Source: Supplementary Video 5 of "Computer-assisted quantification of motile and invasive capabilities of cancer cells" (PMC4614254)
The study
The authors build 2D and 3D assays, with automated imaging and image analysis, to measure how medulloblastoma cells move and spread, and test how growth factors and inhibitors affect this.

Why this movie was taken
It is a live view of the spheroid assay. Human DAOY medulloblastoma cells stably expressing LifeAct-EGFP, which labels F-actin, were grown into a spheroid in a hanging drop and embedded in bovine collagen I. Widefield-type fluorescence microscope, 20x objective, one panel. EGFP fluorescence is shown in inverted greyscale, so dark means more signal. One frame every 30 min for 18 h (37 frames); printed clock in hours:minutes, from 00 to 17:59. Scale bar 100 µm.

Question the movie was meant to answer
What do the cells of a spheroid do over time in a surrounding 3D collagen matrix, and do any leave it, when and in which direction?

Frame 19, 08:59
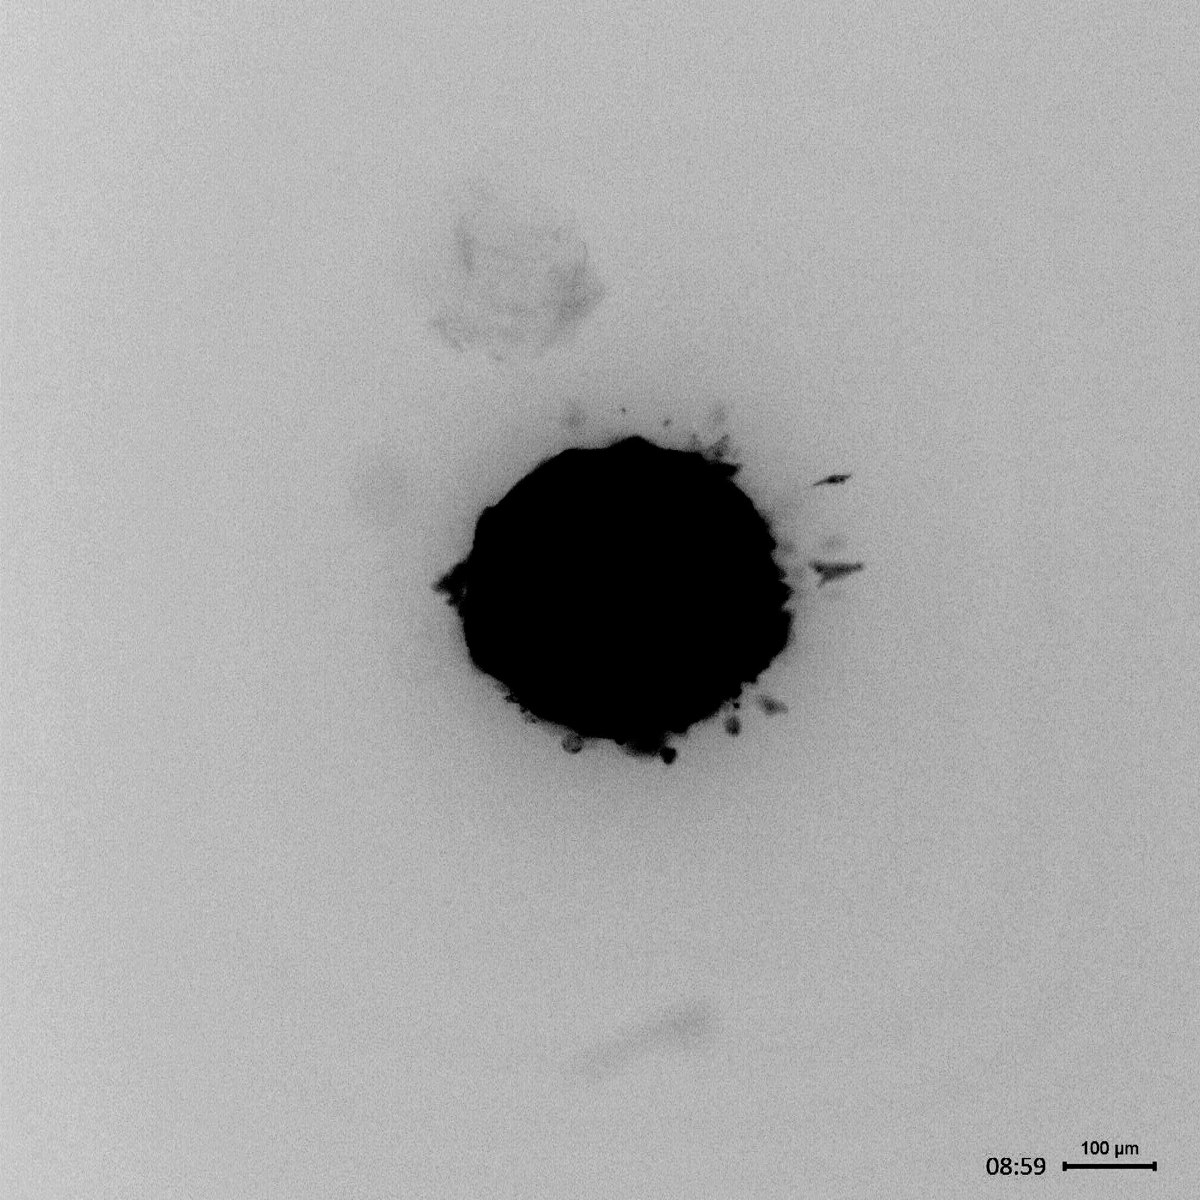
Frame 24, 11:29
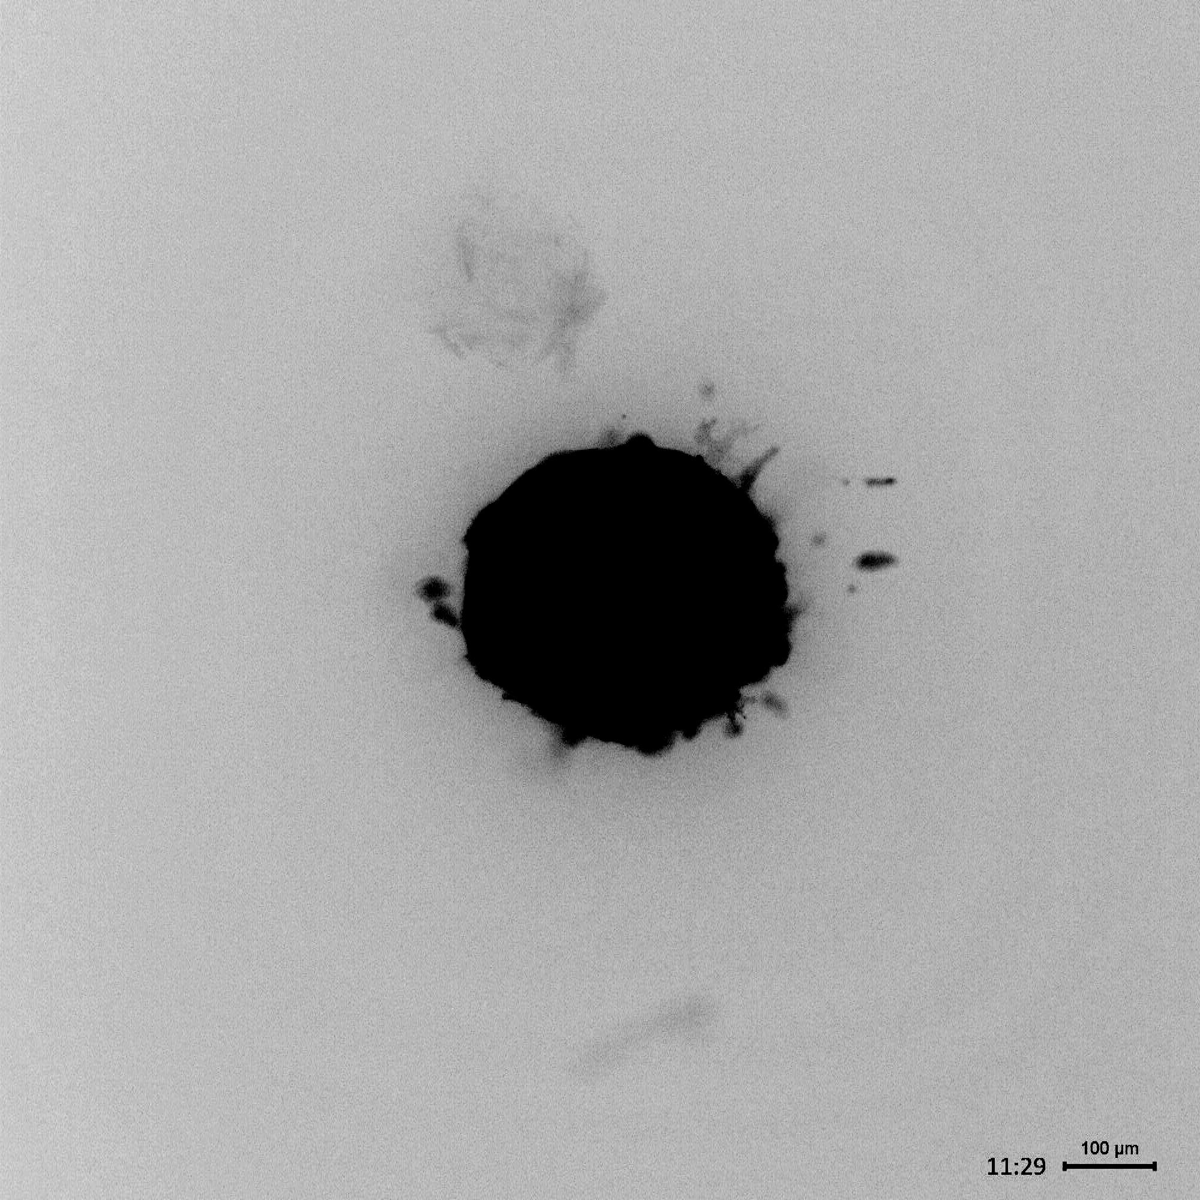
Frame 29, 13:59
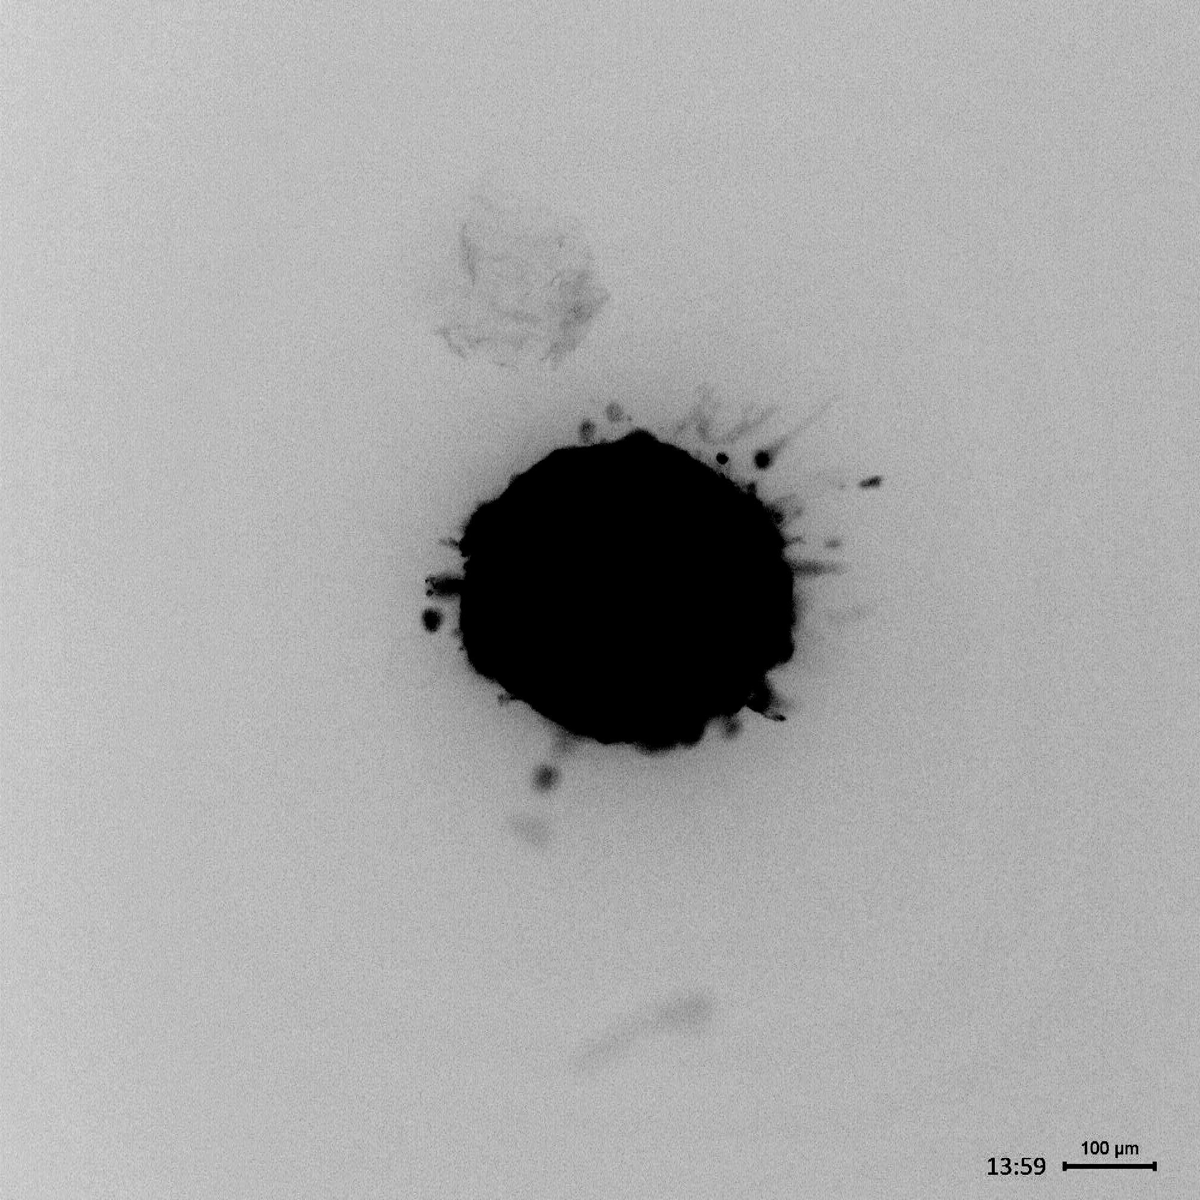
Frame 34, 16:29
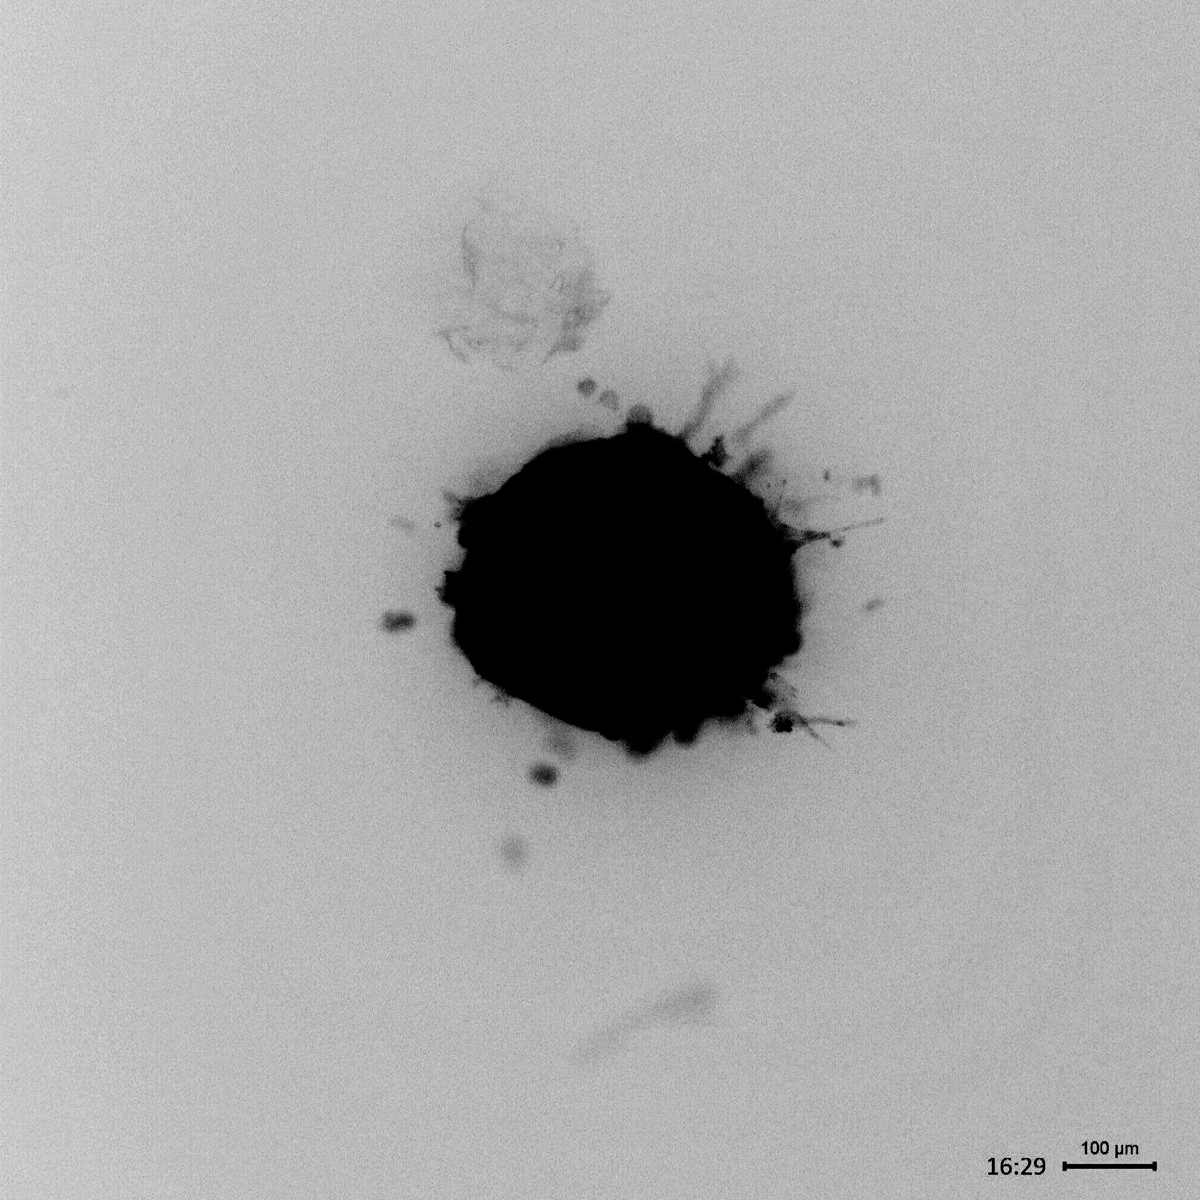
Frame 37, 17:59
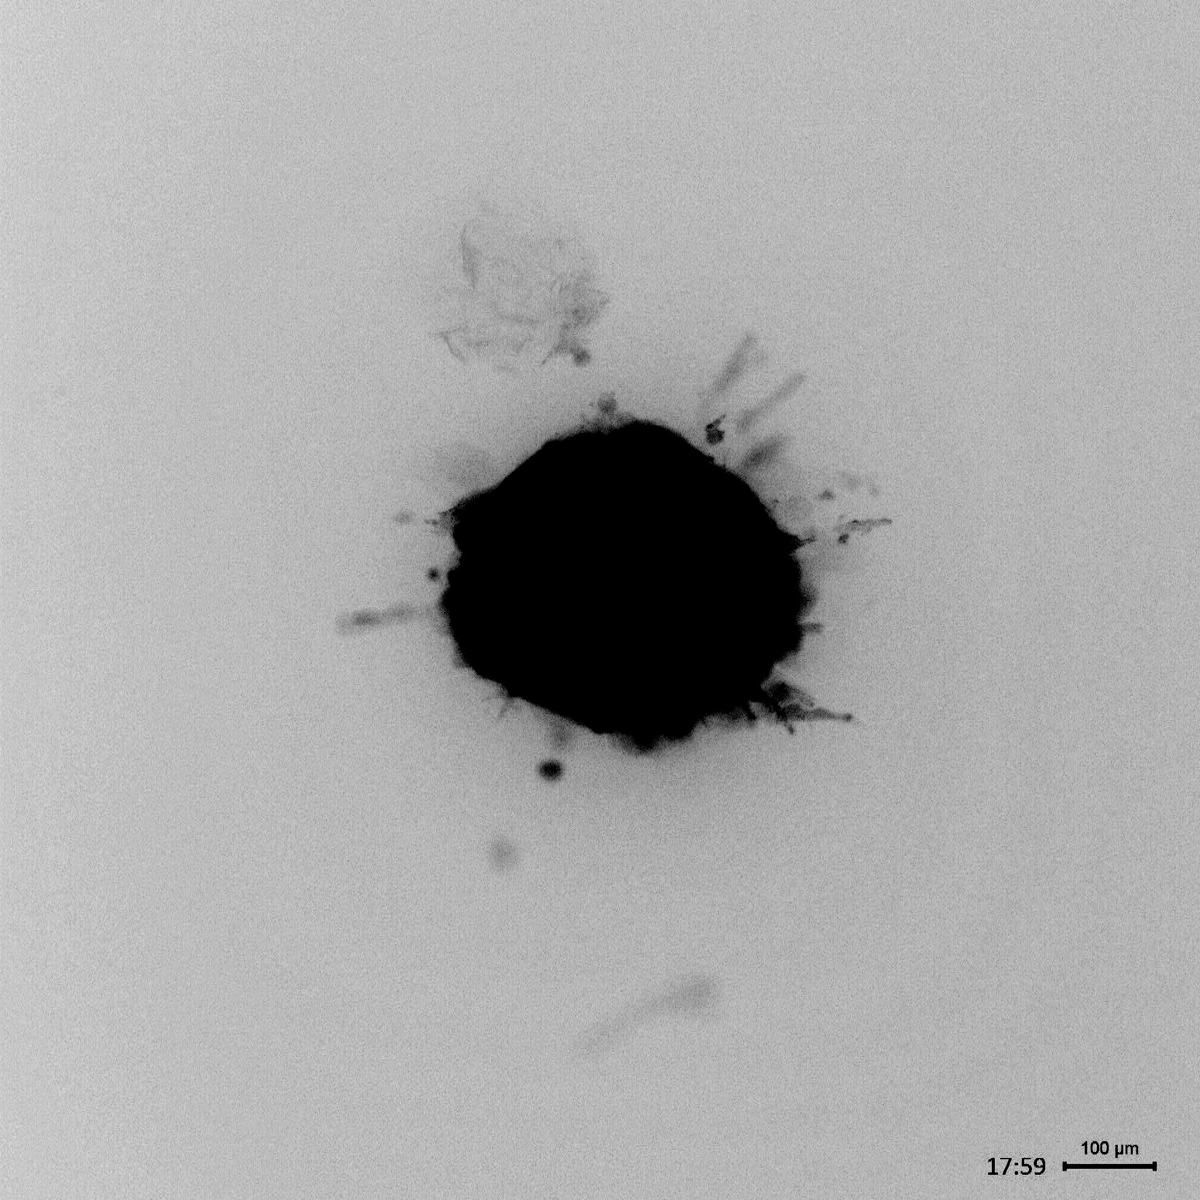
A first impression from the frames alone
The second cell returns to the spheroid while a faint neighbour seems to move outward. Frames: from about 11:59 the second cell stretches toward the rim, reaches it by 12:59, and is not seen outside it by 14:59. Just below its path, a faint blurred body that the notes do not describe appears by about 12:29 and shifts perhaps 40 µm outward, mostly by 14:29; the first cell slips inward only about 10 µm. Inference: opposite motions on neighbouring tracks are hard to explain by uniform matrix recoil, and favour reversal of this cell's own polarity or a private tether. The faint body may lie at another depth, which weakens the comparison.

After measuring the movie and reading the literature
One escaped tumour cell turns back; neighbours do not
In a gel around a ball of brain-tumour cells, one of eight bodies followed outside the ball turned round about 115 µm from the edge and slid back to it along its outward line within about 3.5 hours, while two faint neighbours moved the opposite way.

Can a cell that has left a spheroid come back? In this movie one of eight bodies I could follow outside the rim does, at least in projection. Six of eight stay out to their last readable frame, and one merges again after a short excursion that may be rim growth. The comparable EGF movie gives no repeat: the cell I first took for a partial return keeps its outer edge in place until it is lost among others. This is a single event.

What is seen is clear. Cell 2 reaches 115 µm beyond the rim at 11:29. Its rear has just let go and it is short, 48 µm. It then lengthens towards the spheroid, to 55 and 67 µm, the rim-facing end moving first. It touches the rim by 12:59 and nothing remains outside by 14:59. Outlines overlap at every step, weakest at the turn (0.57), and the return follows the outbound line to within about 5 px.

The opposite motion of the neighbours is also seen. The faint body below moves about 47 µm outward by 14:29, and a second blurred body just above, missed by the reader, moves about 22 µm outward. Debris above the spheroid moves at most 4 px. Uniform recoil or drift therefore does not explain the return, and that part of the reader's inference holds. Both neighbours may lie at other depths.

The cause is untested. Lengthening at the inner end before the outer end withdraws fits a mesenchymal cell changing its front, and I favour this at about 70%. But a pull through a thin, dim strand on a cell still held at its outer end would look alike, and a faint tail did join cell and rim in frames 19-22. Re-entry is also untested: the spheroid is saturated, the cell blurs as it arrives, and the paper's own Fig. S4 marks a blind zone above and below the spheroid.

The paper calls movement 'mostly outward' and, in the passages and figures viewed, shows end points rather than returns. It proposes tunnel formation, so reuse of a tunnel is a fair but unproven guess.

Reversal along lines is known: glioblastoma cells on fibres reverse after 21-31 min, and confined cancer cells can be made to reverse. What is left as new is one medulloblastoma cell doing so in collagen and ending at its own spheroid's edge. Interest is modest.

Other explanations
1. Private tether, or pull by a rim cell (about 17%). For: a faint tail or blob lay between rim and cell in frames 19-22; a pull on a cell still held at its outer end would also lengthen it inwards. Against: no strand visible in frames 23-24; steady motion, not a snap. A thin dim strand would not be seen. Not excluded.
2. Uniform matrix recoil or stage drift (about 3%). Against: neighbours move 22 and 47 µm the other way; debris moves at most 4 px. A gel drift of about 9 px happened earlier (frames 12-24).
3. Focus change or identity swap (about 7%). For: blur on return, overlap only 0.57 in frames 24-25, a new protrusion just above from frame 29. Against: overlap 0.67-0.99 in every later step and the same tilted line.
4. Division at the compact stage (about 1%). One body before and after; the small dot below was already there in frames 20-24, then vanished.
5. Coupling between neighbours (a possible trigger for reversal, not given a share). The upper body moves opposite to cell 2 both before and after frame 24, but this is one pair, perhaps at different depths.

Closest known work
Nearest, passages read: PMC5809563. U251 glioblastoma cells on suspended fibres reverse spontaneously, mean persistence 21 min (single fibre) and 31 min (parallel fibres). Same: reversal along a line. Left as new: the reversal is in collagen, after a long outward run from a spheroid, and ends at the spheroid edge.
PMC9576788 (passages read): MDA-MB-231 cells in channels reverse after light-driven RhoA at the front; cells also followed leaving spheroids. Differs: induced; no return to a spheroid in the passages read.
PMC9395190 (passages read): nucleus-free fibroblast fragments reverse about every 36 min in cell-derived matrix.
PMC4589685 (passages read): fibre alignment sets protrusion direction and persistence in 3D collagen.
PMC6995242 (passages read): time-lapse of cells leaving coated beads; no return in the passages read.
PMC8887745 (abstract only, not opened): invasion biased along radial fibres, modelled as Brownian diffusion; inward steps would be expected (my inference).

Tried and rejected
- My first report's EGF repeat (a cell withdrawing part way) is withdrawn: the outer edge does not retreat in frames 23-30. The slight inward drift of an EGF clump was seen in images only and is not counted.
- Blob thresholding outside the mask returned noise; replaced by edge profiles.
- Phase correlation on the streak was unreliable (jump to 97 px); replaced by normalised cross-correlation with an inserted-shift check.
- Upper-body centroids after frame 31, faint-body centroids after frame 34 and cell 1 in frames 34-36 merge with other objects and are not used. Inner edges for the EGF cell jump and are not used.
- Coupled anti-motion of the upper body: seen in one pair, not testable.
- Searches for cells rejoining a spheroid gave no direct match.

